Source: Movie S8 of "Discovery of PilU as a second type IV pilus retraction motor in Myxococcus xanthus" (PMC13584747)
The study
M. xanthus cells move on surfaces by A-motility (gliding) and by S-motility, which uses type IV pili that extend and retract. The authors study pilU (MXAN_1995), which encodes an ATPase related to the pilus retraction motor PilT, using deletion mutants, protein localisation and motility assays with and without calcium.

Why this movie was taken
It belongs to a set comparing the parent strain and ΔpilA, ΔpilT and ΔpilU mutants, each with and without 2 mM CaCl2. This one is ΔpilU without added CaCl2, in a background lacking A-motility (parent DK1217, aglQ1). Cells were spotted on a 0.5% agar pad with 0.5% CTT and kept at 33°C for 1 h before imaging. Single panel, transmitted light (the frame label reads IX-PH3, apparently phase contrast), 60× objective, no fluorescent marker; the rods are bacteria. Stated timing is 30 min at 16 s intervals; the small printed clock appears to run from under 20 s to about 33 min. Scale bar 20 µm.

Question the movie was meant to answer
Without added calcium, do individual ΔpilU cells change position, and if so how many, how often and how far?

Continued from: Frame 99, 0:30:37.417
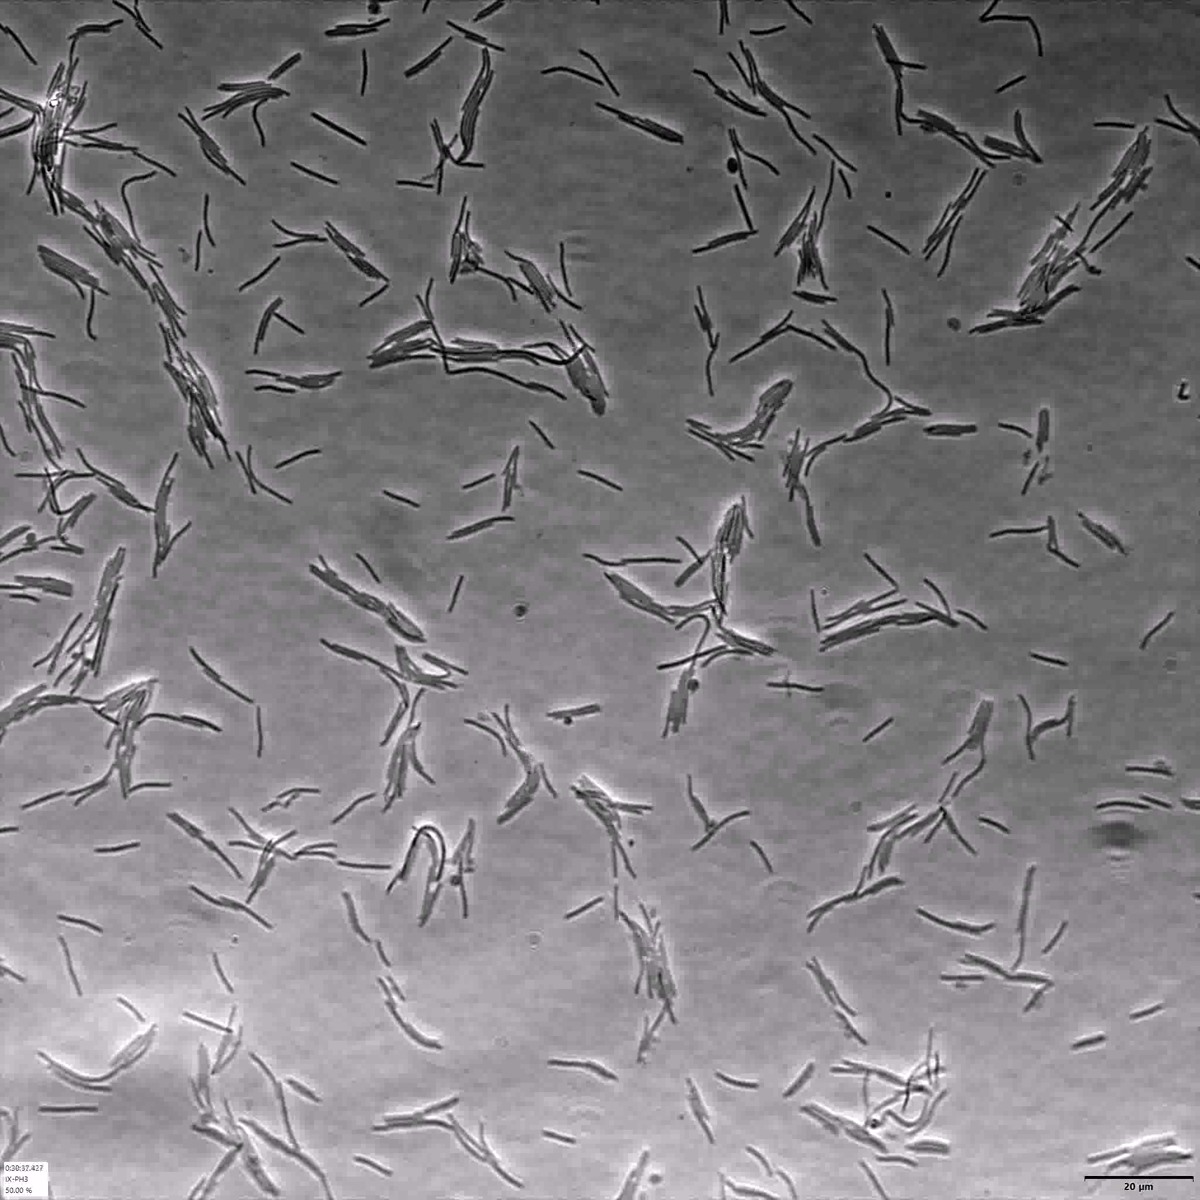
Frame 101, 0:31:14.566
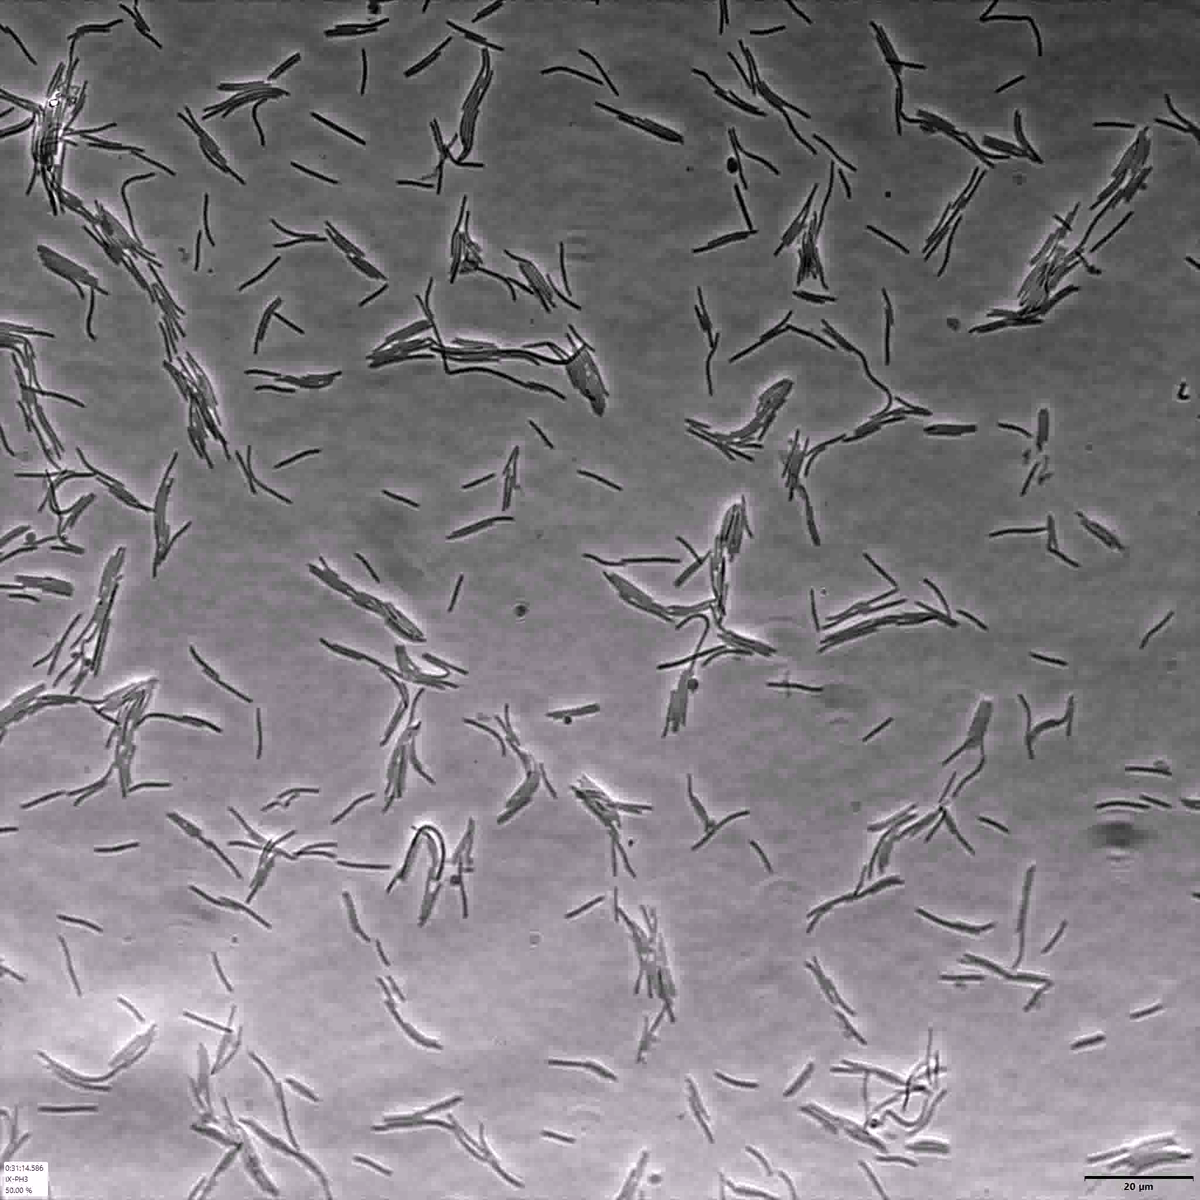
Two ΔpilU cells carry on the transfers between bundles over these 37 s, while most others stay put. At the break in the streak, the rod from the lower bundle joins the upper bundle with its front pole and frees its rear pole from the lower one, moving about 3 µm. The rod that reached the end of the large horizontal bundle slides about 2 µm further in alongside its new neighbours. In the large curved group, the protruding rod advances about 1 µm deeper among the cells around it.

The streak rod has now let go of its old bundle while still moving, so a push from there can no longer drive it. PilT-driven retraction of a pilus attached ahead probably does, helped perhaps by adhesion once the cells lie side by side; the fibres are unseen. Isolated rods, the hairpin and the chains keep their positions, as they have for most of the recording. What distinguishes the movers is again a neighbour within about a cell length, in line with where pili could reach.

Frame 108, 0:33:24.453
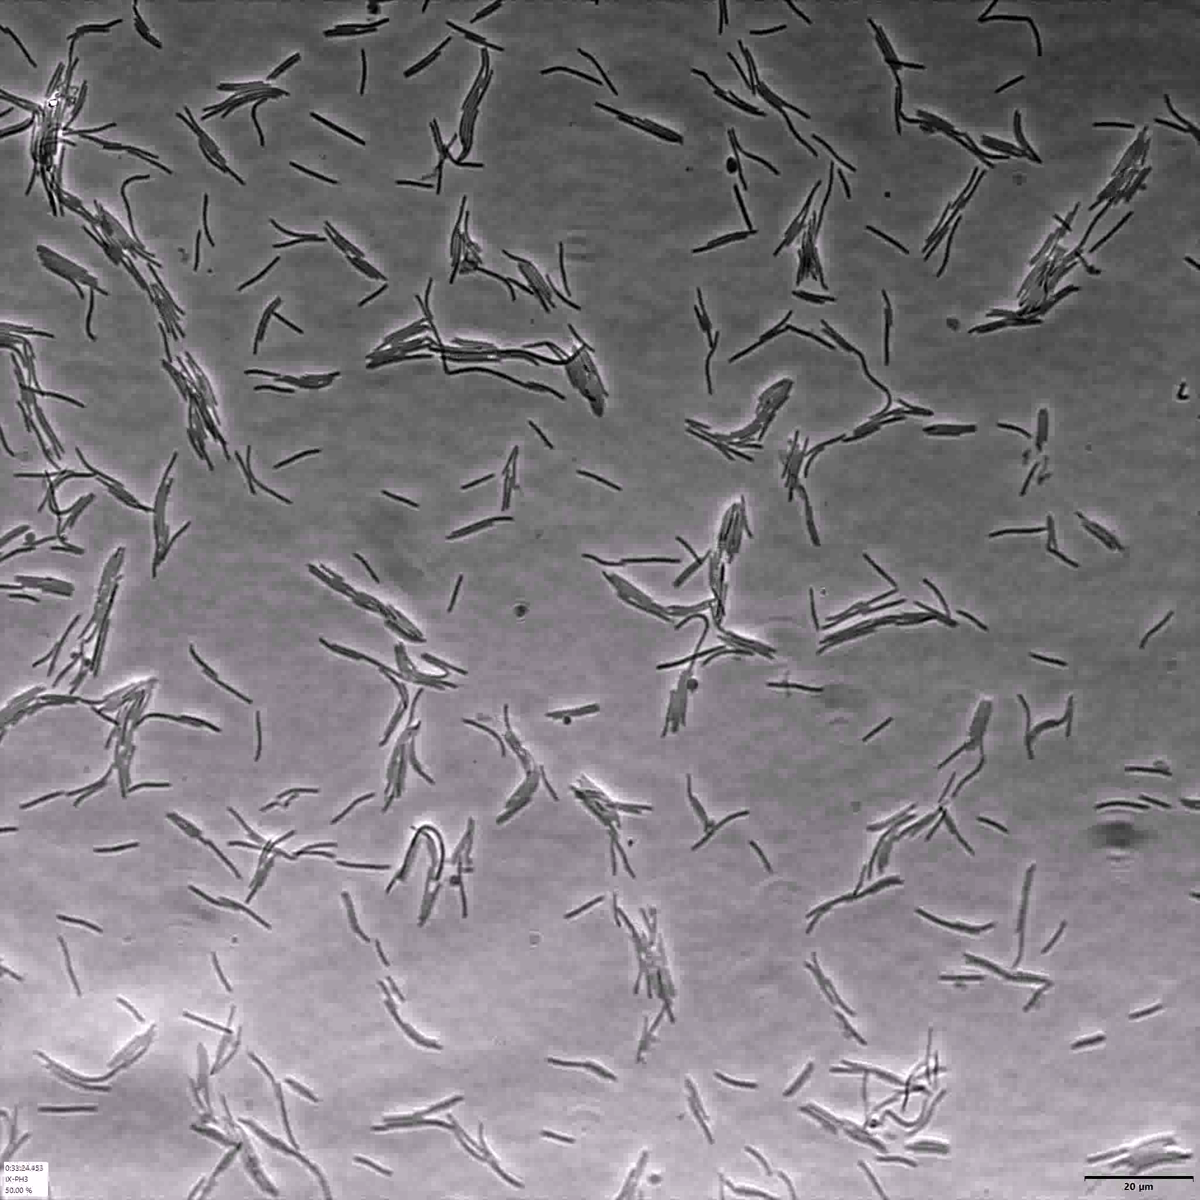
Few ΔpilU cells move over these 130 s, and those that do finish transfers already begun. The rod that left the lower bundle at the break in the streak slides about 4 µm more, into the upper bundle, leaving only the earlier rod across the gap. The rod that moved to the end of the large horizontal bundle merges with it, and the one in the large curved group draws in by a further 2 µm. Near the tall upright bundle of the star-shaped cluster, a rod slides away and widens a small gap above it. Isolated rods, the hairpin and the large bundles keep their positions.

Activity has declined gradually and not stopped: the area newly covered by cells in 2.5 minutes is now about a quarter of what it was at the start, with most of the fall in the first half. The pad may be drying, contacts may be strengthening, or the cells within pilus reach may already have joined a group. Across the recording, cells without PilU or added calcium can still reposition, probably through PilT-driven retraction. Only a minority do so, at about 1–4 µm per minute, mostly over less than a cell length, with a few rods going one to two cell lengths.

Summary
M. xanthus cells lacking gliding motility should move only by type IV pili: PilB extends the fibres, they attach to the surface, neighbours or matrix, and PilT retracts them. Here PilU is also absent and no calcium was added. A minority of rods still moved lengthwise, within or beside groups, from the first two minutes to the end. By 8:21 one rod had crossed from one chain to another, about 8 µm, and two more later took the same line. Between about 13 and 28 min another left its bundle, crossed bare agar and joined the long streak, about 13 µm in all, the longest journey followed. By 21:20 a rod had left its group for open agar. Links kept forming and breaking: the streak joined by 12:41 had reopened by 21:20. Two more rods passed between bundles after 29:25. The moves were slow, about 1–4 µm per minute, and activity fell about fourfold over the recording. Most isolated rods and the hairpin group held their places. PilT-driven retraction probably supplied the force, but no pili were visible, and pushing or adhesive tension could explain some moves.

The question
Yes: some individual ΔpilU cells change position without added calcium. Of 78 isolated rods or small pairs followed from the first frame, 11 moved more than 2 µm and 22 more than 1 µm before touching a group or being lost, so these are lower limits. Most displacements were 2–5 µm; a few rods went one to two cell lengths, by creeping for many minutes with short slow spells. In the companion movies without calcium, no isolated ΔpilA (67) or ΔpilT (85) rod moved more than 2 µm, which supports pili and PilT as the source, while parent cells covered new area about ten times faster at the start and nearly forty times faster at the end. Losing PilU therefore leaves weak movement, a large deficit against the parent. ΔpilU cells with calcium were about as inactive. These are single fields with different cell arrangements, and crowded cells were not all tracked.

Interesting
First, successive cells took the same path: three rods left one group and crossed to the same bundle along one line. They may follow matrix left by the first. Confidence is moderate, since nearby aligned bundles also limit the routes. Staining exopolysaccharide and testing a matrix-deficient mutant would help.

Second, movers cluster near neighbours, while most isolated rods stay still. This agrees with earlier work in which S-motile cells moved on agar in groups and not singly (PMC3016331), and exopolysaccharide was the trigger for retraction. I am fairly confident in the pattern and unsure of its cause here. Tracking displacement against neighbour distance, adding purified exopolysaccharide and labelling pili would test it.

Third, movement is slow, and declined more than in the parent. In Vibrio cholerae, loss of PilU roughly halves retraction rate and force (PMC6821130), so cells here might stall against adhesion; drying of the pad or strengthening contacts are alternatives. Confidence in the decline is good for this field and low for its cause. Measuring pilus force, and repeated recordings under controlled humidity with parent cells alongside, would separate these.

